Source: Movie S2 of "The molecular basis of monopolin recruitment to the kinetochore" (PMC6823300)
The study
The authors use structures, mutants and imaging in budding yeast (Saccharomyces cerevisiae) to ask how the monopolin complex binds the kinetochore protein Dsn1, and what this does to sister chromatids in meiosis I.

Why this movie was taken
It tests Dsn1-E90A N94A D97A, in which three polar residues of the Dsn1 region called Box 2 are changed to alanine. Live diploid cells were put in sporulation medium for about 2 h before imaging. CEN5-GFP (cyan) marks the centromere of only one of the two chromosome V homologs, so it follows one pair of sister chromatids. Mtw1-tdTomato (red) labels kinetochores and shows progress through meiosis; strains in this experiment are also described as carrying Pds1-tdTomato, whose loss marks anaphase I onset. Single panel, maximum projection of 8 z-planes; two cells are labelled A and B. The printed clock runs from 0 to about 4 h 45 min; frames are probably 15 min apart. The scale bar appears to read 2 µm.

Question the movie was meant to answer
In this mutant, where do the CEN5-GFP-marked sister centromeres go at anaphase I, to the same pole or to opposite poles?

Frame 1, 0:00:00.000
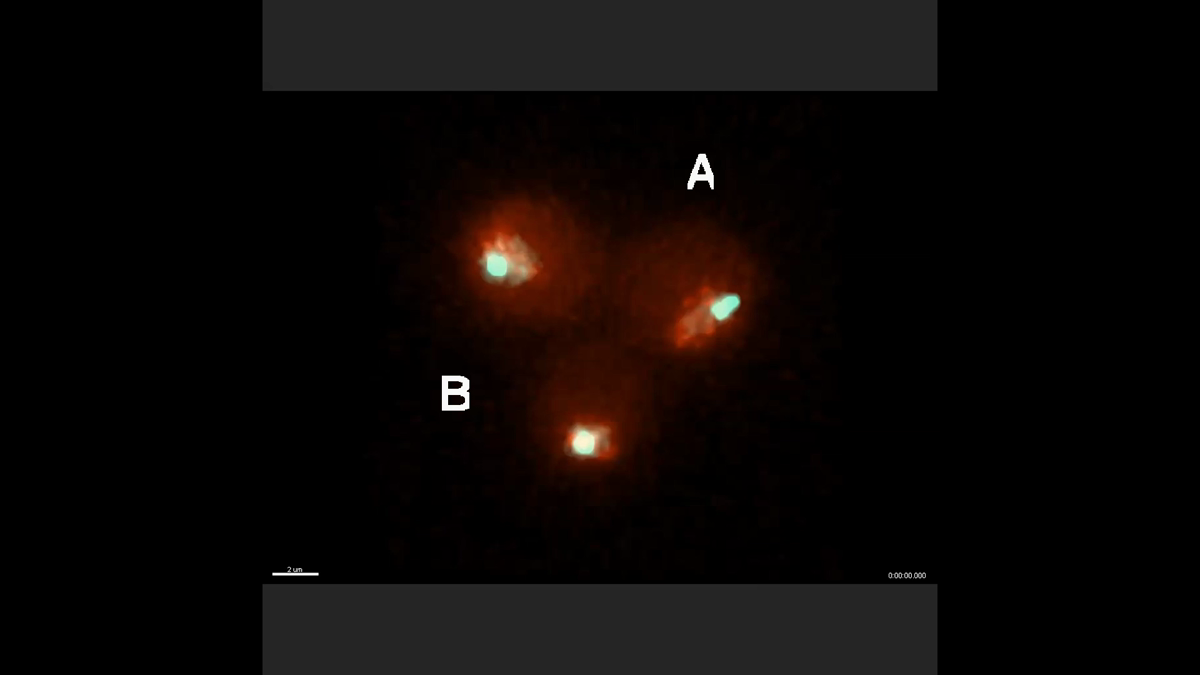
Each diploid yeast cell is preparing to segregate its chromosomes in meiosis I, when homologs separate and sister chromatids normally stay together. Monopolin (Csm1, Lrs4, Mam1 and the kinase Hrr25) makes this possible: it binds Dsn1, a subunit of the Mtw1-containing kinetochore complex, and joins the two sister kinetochores so that they act as one unit and attach to one pole. At anaphase I, separase cleaves Rec8 cohesin on chromosome arms, while shugoshin-PP2A protects cohesin at centromeres until meiosis II.

The Dsn1-E90A N94A D97A mutation may weaken the monopolin contact. If so, the sister kinetochores could attach to opposite poles, and the marked CEN5 sisters could be pulled apart in anaphase I, although protected centromeric cohesin might still restrain them.

At present, all three visible cells have one undivided nucleus, with no sign of anaphase. Each contains a single CEN5-GFP focus, so the sister centromeres are together or too close to resolve; the elongated focus near A could be two closely spaced sisters or movement between z-planes. Mtw1 signal is spread in clumps through the nuclear region, possibly with nuclear Pds1 contributing, which fits prophase I, when kinetochores are probably dispersed. The fainter GFP haze is probably reporter protein not bound at CEN5.

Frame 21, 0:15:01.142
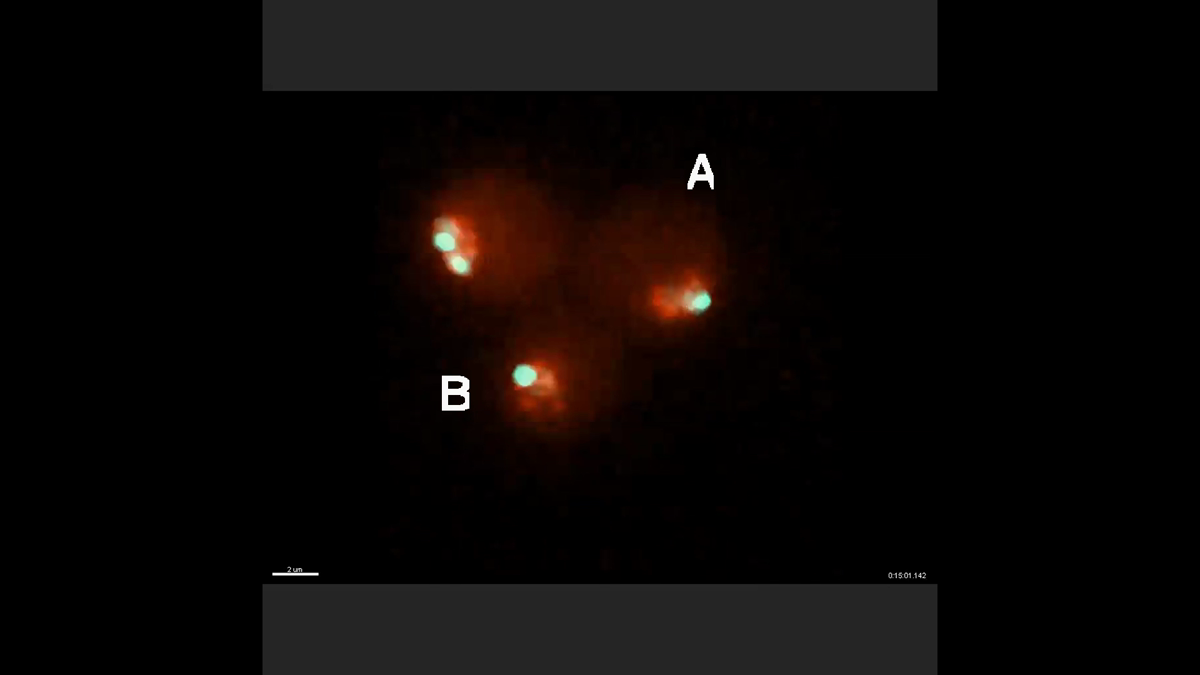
All three cells still seem to be in prophase I: each keeps one undivided nucleus with Mtw1 signal in several dispersed clumps, rather than the compact kinetochore cluster expected once a spindle has captured them. The nuclei have changed shape, most clearly in B, where the clumps now spread over a wider area. In budding yeast, actin cables pull telomeres through the nuclear envelope during prophase I, and that probably contributes here, although the cells themselves also shifted.

The unlabelled cell now has two CEN5-GFP foci about 1 µm apart inside its single nucleus. With kinetochores still dispersed, spindle forces are an unlikely cause. The sister centromeres may have parted briefly, or one moving centromere may have been captured twice across the z-planes. Either way, this is not anaphase segregation.

A's elongated focus is now compact, so whatever stretched it was transient. B keeps one focus. None of this yet tests whether monopolin still joins the sister kinetochores.

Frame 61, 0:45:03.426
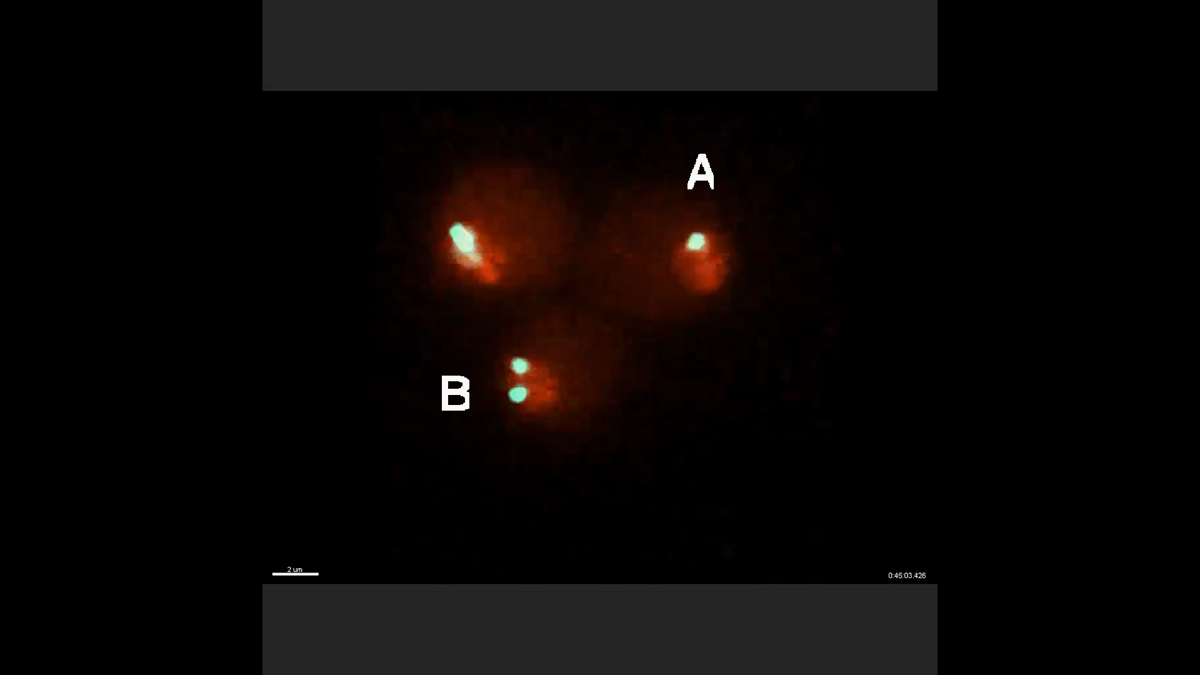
All three cells still appear to be in prophase I. None has split its Mtw1 signal into two separating groups, and each keeps one nucleus that changes shape and position, as expected from continuing prophase movements. In A, the Mtw1 signal is as widely spread as 15 minutes earlier, so its kinetochores are not yet gathering; CEN5-GFP has moved from within that signal to its edge.

B now has two round CEN5-GFP foci about 1.2 µm apart, each smaller than its earlier single focus, so the sister centromeres may have parted. The unlabelled cell argues against reading this as segregation: its two foci had merged into one compact focus by 0:30, and that focus is now drawn into a streak. Such reversible changes fit either brief loosening between sisters or a centromere moving while the z-planes were collected. B's pair must persist, or move apart with dividing Mtw1 clusters, before it says anything about monopolin.

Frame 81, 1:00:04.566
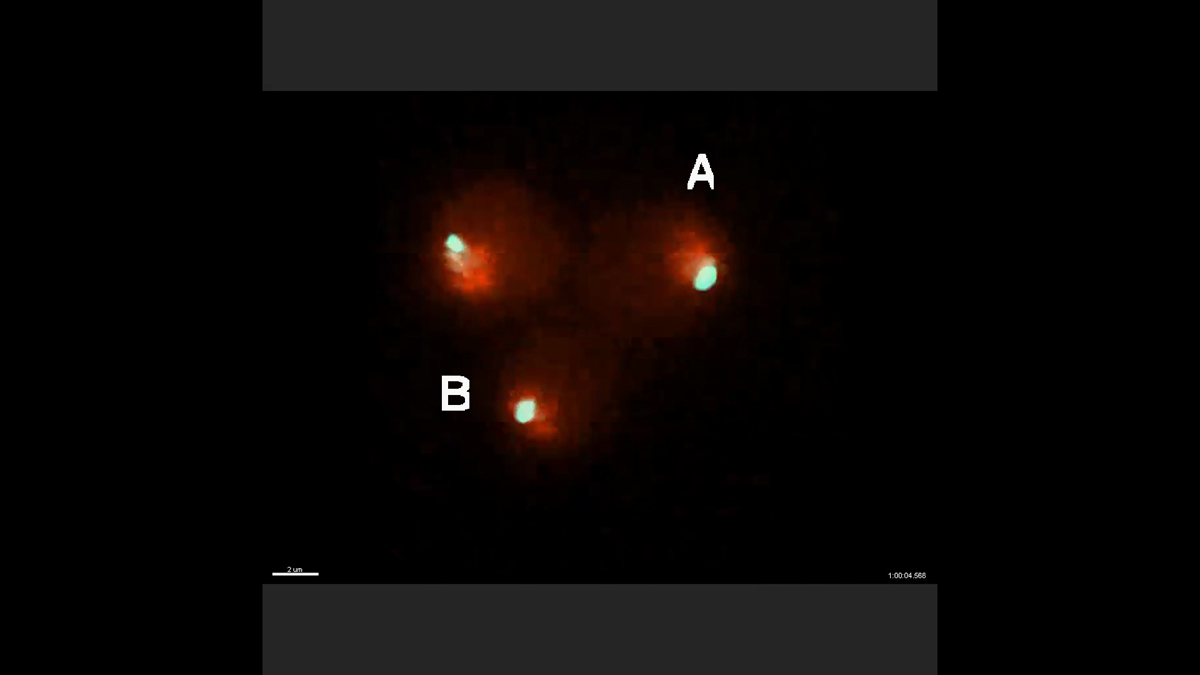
The marked sister centromeres in B are back together: the two foci seen 15 minutes ago are now one larger focus. That rules out B's pair as the start of segregation, because anaphase would carry sisters steadily farther apart along with dividing Mtw1 clusters. If the sisters really had parted, cohesin still linking them elsewhere along the chromosome probably let them come back together. A single centromere caught twice as it moved during the z-series remains possible.

All three cells still look like prophase I, with Mtw1 signal loosely spread within one nucleus. A's Mtw1 signal covers as much area as before, and its CEN5-GFP focus has gone from one edge of it to the opposite edge, about 1.5 µm, which fits whole-nucleus turning or chromosome movement in prophase. The unlabelled cell's streak has shortened to a compact focus with a fainter tail. Monopolin function remains untested.

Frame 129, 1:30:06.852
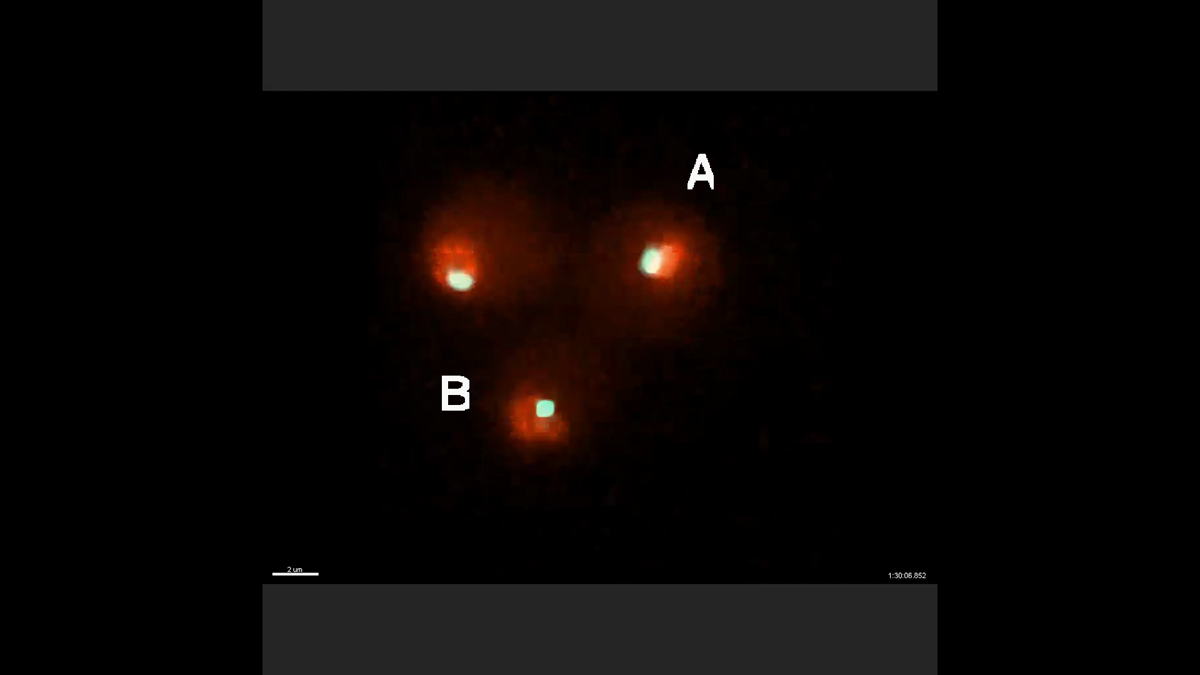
A is advancing first: its kinetochores have begun to gather, although no cell has yet split its Mtw1 signal toward two poles. From 1:15, A's loosely spread Mtw1 became a brighter mass covering about 2.5–3 µm² instead of 4 µm², with CEN5-GFP overlapping its edge, and it has stayed that way at 1:30 as the nucleus moved toward the cell centre. This fits kinetochores being captured by a forming meiosis I spindle after prophase, though no spindle marker shows it.

The other two cells still look like prophase I, with chromosomes moving in undivided nuclei. In the unlabelled cell, two CEN5-GFP foci about 1.1 µm apart appeared at 1:15 and were one focus again by 1:30. This is its second such pair to merge. Both foci were about as large as the usual single focus, which mildly favours one moving centromere captured twice, though saturated signal makes size a poor guide and brief sister parting remains possible.

B's single focus went to one edge of the nuclear signal, then about 1.3 µm back toward the other side, so its motion has no sustained direction, unlike anaphase. Monopolin function remains untested.

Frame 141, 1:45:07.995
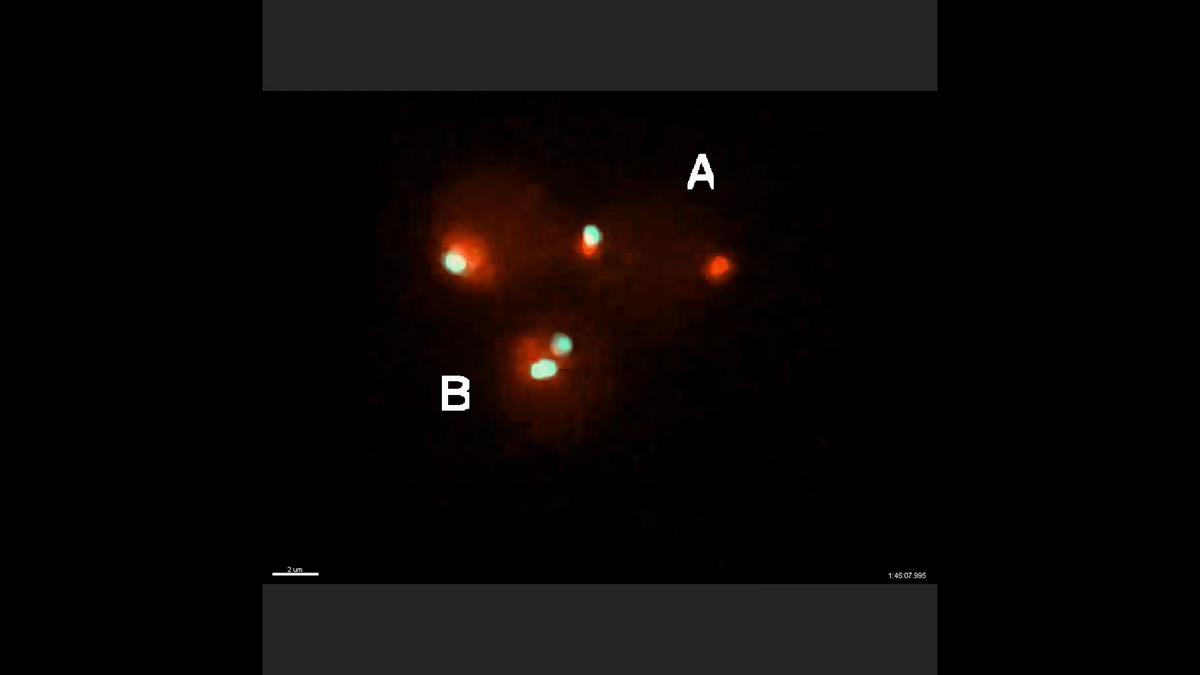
A has gone through anaphase I, and its marked sister centromeres went to the same pole. Its single nuclear mass has resolved into two compact Mtw1 clusters about 5.6 µm apart, with CEN5-GFP beside one and none visible at the other. The diffuse tdTomato around them has also faded, which fits Pds1 destruction releasing separase to cut arm cohesin. The compaction at 1:30 was therefore probably kinetochore clustering before division.

In this cell, the chromosome V sisters behaved as one unit despite the Box 2 mutation, so enough monopolin function probably remained. However, defective sisters can also travel together by chance, so one cell cannot show that function is normal.

B still looks like prophase I, with loose Mtw1 clumps. Its two CEN5-GFP foci are about 1.3 µm apart, and the brighter one is elongated, perhaps two-lobed. Only two sisters are marked, so this favours movement during the z-series. The unlabelled cell keeps one focus and an undivided nucleus.

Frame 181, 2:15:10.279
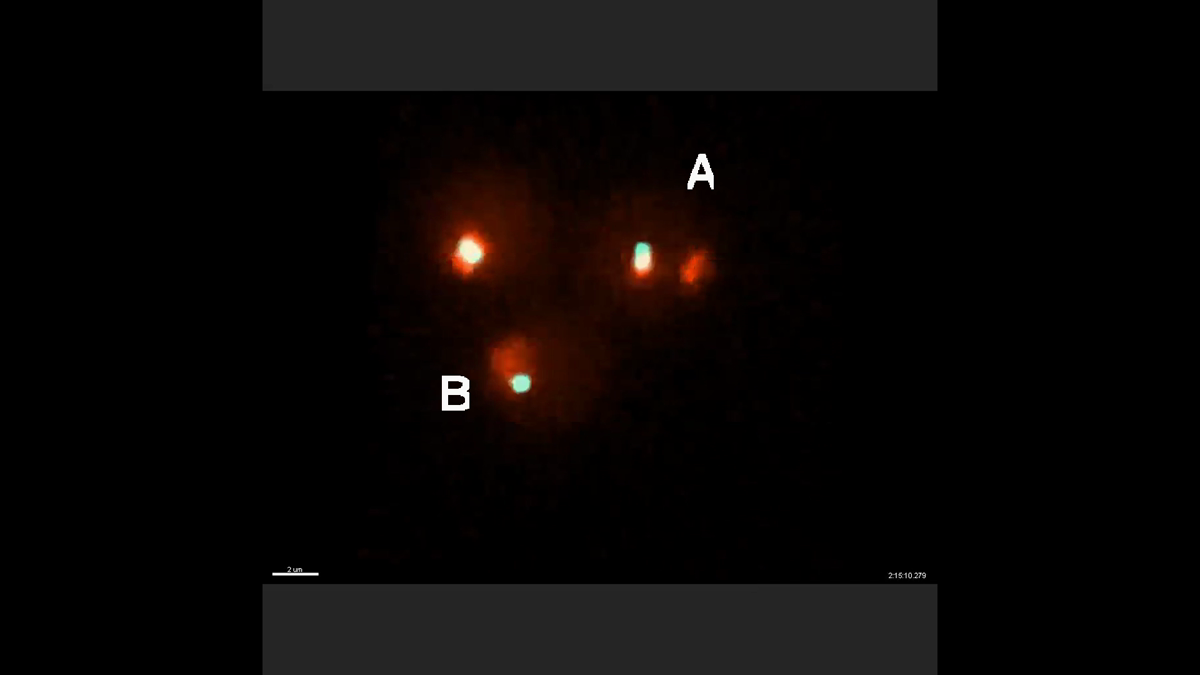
A has left anaphase I and is probably moving into meiosis II. Its two Mtw1 clusters stayed about 5.6 µm apart at 2:00, then came within about 2.2 µm by 2:15, as expected if the long anaphase I spindle disassembled and stopped holding the two chromosome sets apart. Yeast keeps its nuclear envelope intact, so both sets can relax toward each other within one nucleus. CEN5-GFP stayed with the same cluster throughout, which strengthens the reading that the sisters co-segregated.

Both of A's clusters are now elongated across the old division axis, and slightly more tdTomato haze surrounds them. This may be two meiosis II spindles forming as Pds1 reaccumulates. The CEN5-GFP focus is stretched too, perhaps because sisters are coming under bipolar tension.

The unlabelled cell has gathered its Mtw1 signal into a bright compact mass overlapping CEN5, so its kinetochores may be clustering before anaphase I, as A's did. B remains in prophase I, and its extra focus was gone by 2:00, confirming that it was transient.

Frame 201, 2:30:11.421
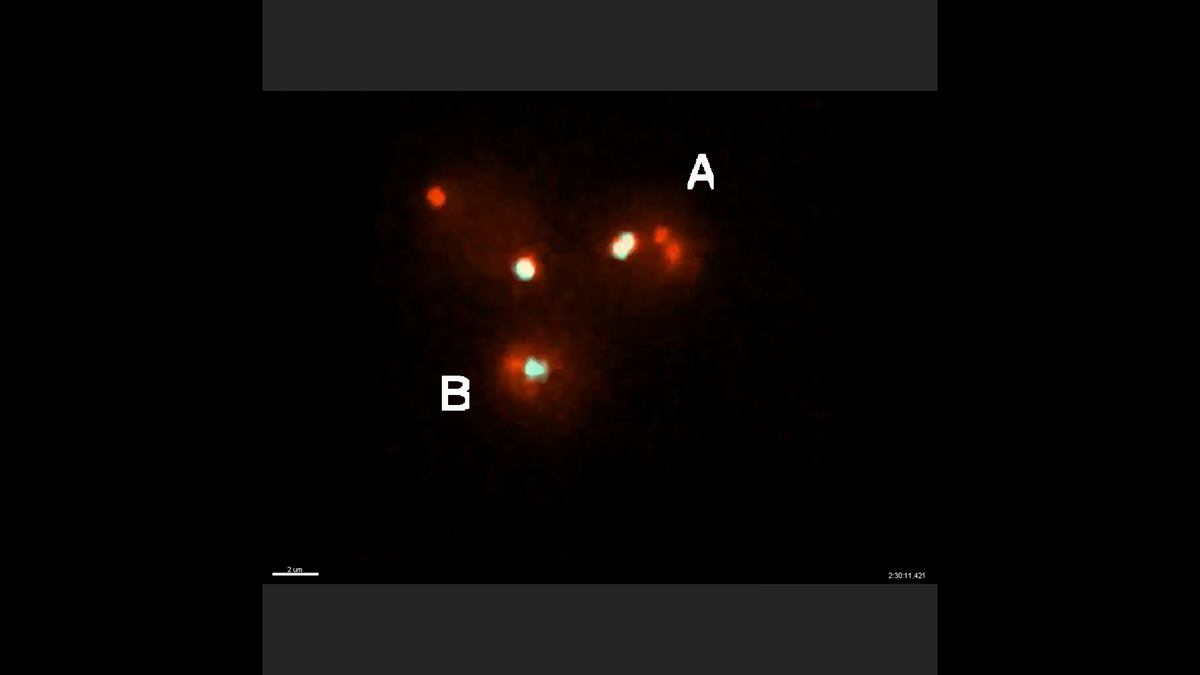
The unlabelled cell has gone through anaphase I, and its marked sister centromeres also went to one pole. The compact mass seen at 2:15 was therefore probably clustered kinetochores on a metaphase I spindle: within 15 minutes it has resolved into two tight Mtw1 clusters about 5 µm apart, with a single CEN5-GFP focus on one and none on the other. This is the second cell of two in which the sisters co-segregated despite the Box 2 mutation. That makes residual monopolin function more likely, but two cells cannot exclude chance or a partial defect.

A now looks more clearly like meiosis II. Its CEN5-free cluster has become two Mtw1 foci about 1 µm apart, as expected if sister kinetochores are being pulled toward opposite poles of a new spindle. CEN5-GFP on the other cluster looks two-lobed, perhaps sisters under tension but not separated.

B still looks like prophase I, with diffuse, clumped Mtw1 around one irregular CEN5 focus.

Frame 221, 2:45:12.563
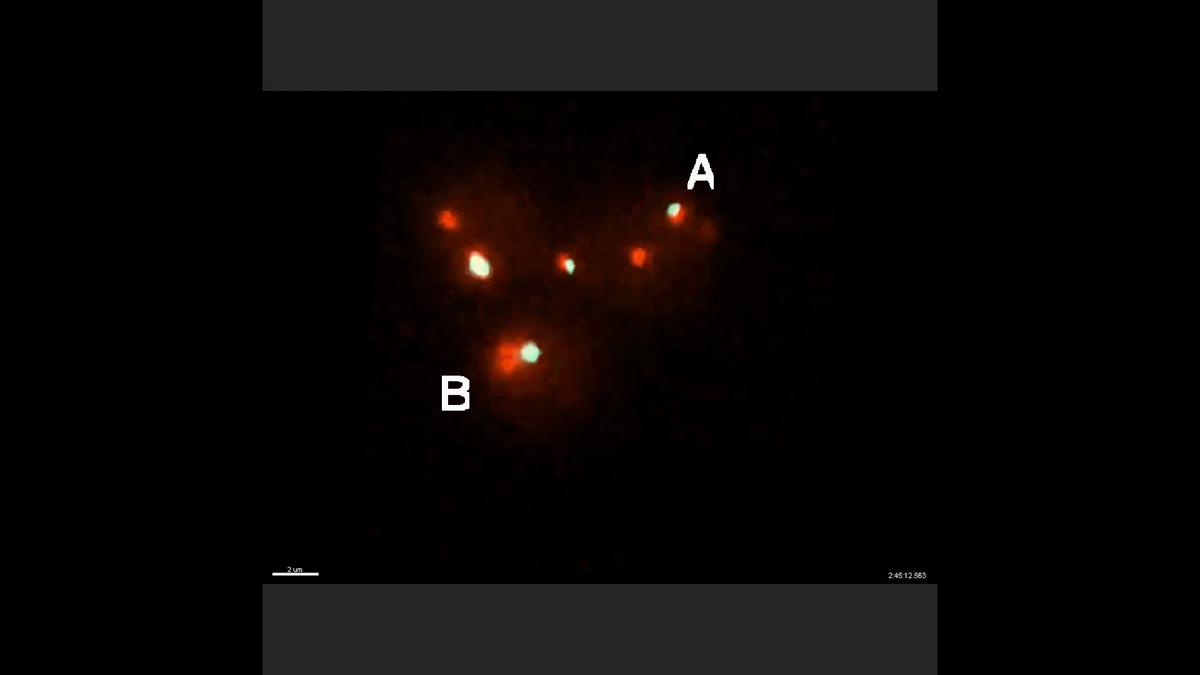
A has gone through anaphase II, and its marked sister centromeres have finally separated. Its two Mtw1 clusters have become four masses, one of them faint. The single CEN5-GFP focus has been replaced by two smaller foci about 5 µm apart, each beside its own Mtw1 mass, and the other two masses carry none. This shows that A's earlier focus held both sisters, strengthening the reading that they co-segregated in meiosis I. Centromeric cohesin probably held them together until separase cleaved it now, so the two-lobed focus at 2:30 fits sisters under bipolar tension.

The unlabelled cell is probably leaving anaphase I: its Mtw1 clusters have come from about 5 µm to 2.4 µm apart, repeating A's apparent spindle disassembly. Its CEN5 signal remains one elongated focus on one cluster.

B has not divided, but its Mtw1 signal is more compact, with CEN5 at its edge. Kinetochores may be clustering before anaphase I, though this needs to persist.

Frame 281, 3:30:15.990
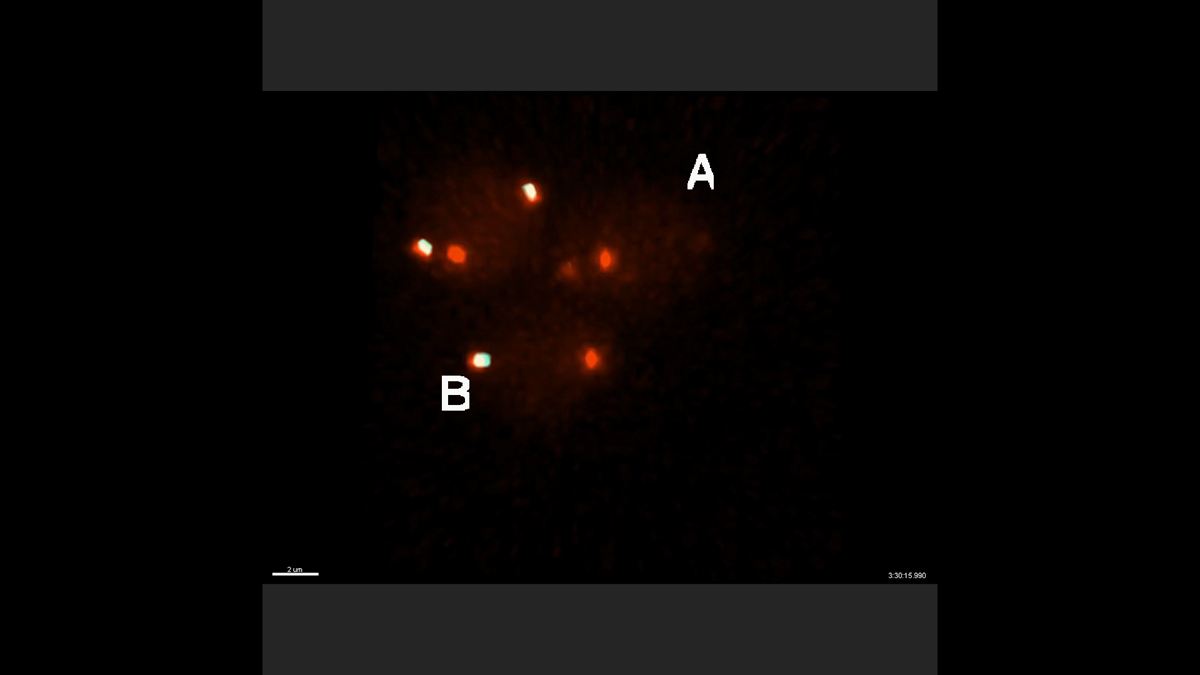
B has now gone through anaphase I, and its marked sister centromeres went to one pole, so all three cells have co-segregated CEN5 despite the Box 2 mutation. Its kinetochores gathered into a bright mass at 3:00. By 3:15 they formed two Mtw1 clusters about 1.9 µm apart, while the surrounding tdTomato haze was undiminished, as on a metaphase I spindle or at the first moment of anaphase. The clusters are now 4.9 µm apart and the haze has faded, which fits Pds1 loss. CEN5-GFP stayed with one cluster. Residual monopolin function looks likely; sisters oriented at random would give three of three only about one time in eight, so a partial defect remains possible.

The unlabelled cell began its second division by 3:00, when its two Mtw1 clusters had resolved into four masses, one faint. Only one CEN5-GFP focus showed then, probably because its sister lay on the faint mass near the edge of the imaged depth. The cell now shows two foci about 5 µm apart, each with Mtw1, so the earlier focus held both sisters.

A's CEN5-GFP foci have faded from view with their kinetochore masses, probably because its meiotic products drifted out of focus, rather than by losing chromosomes.

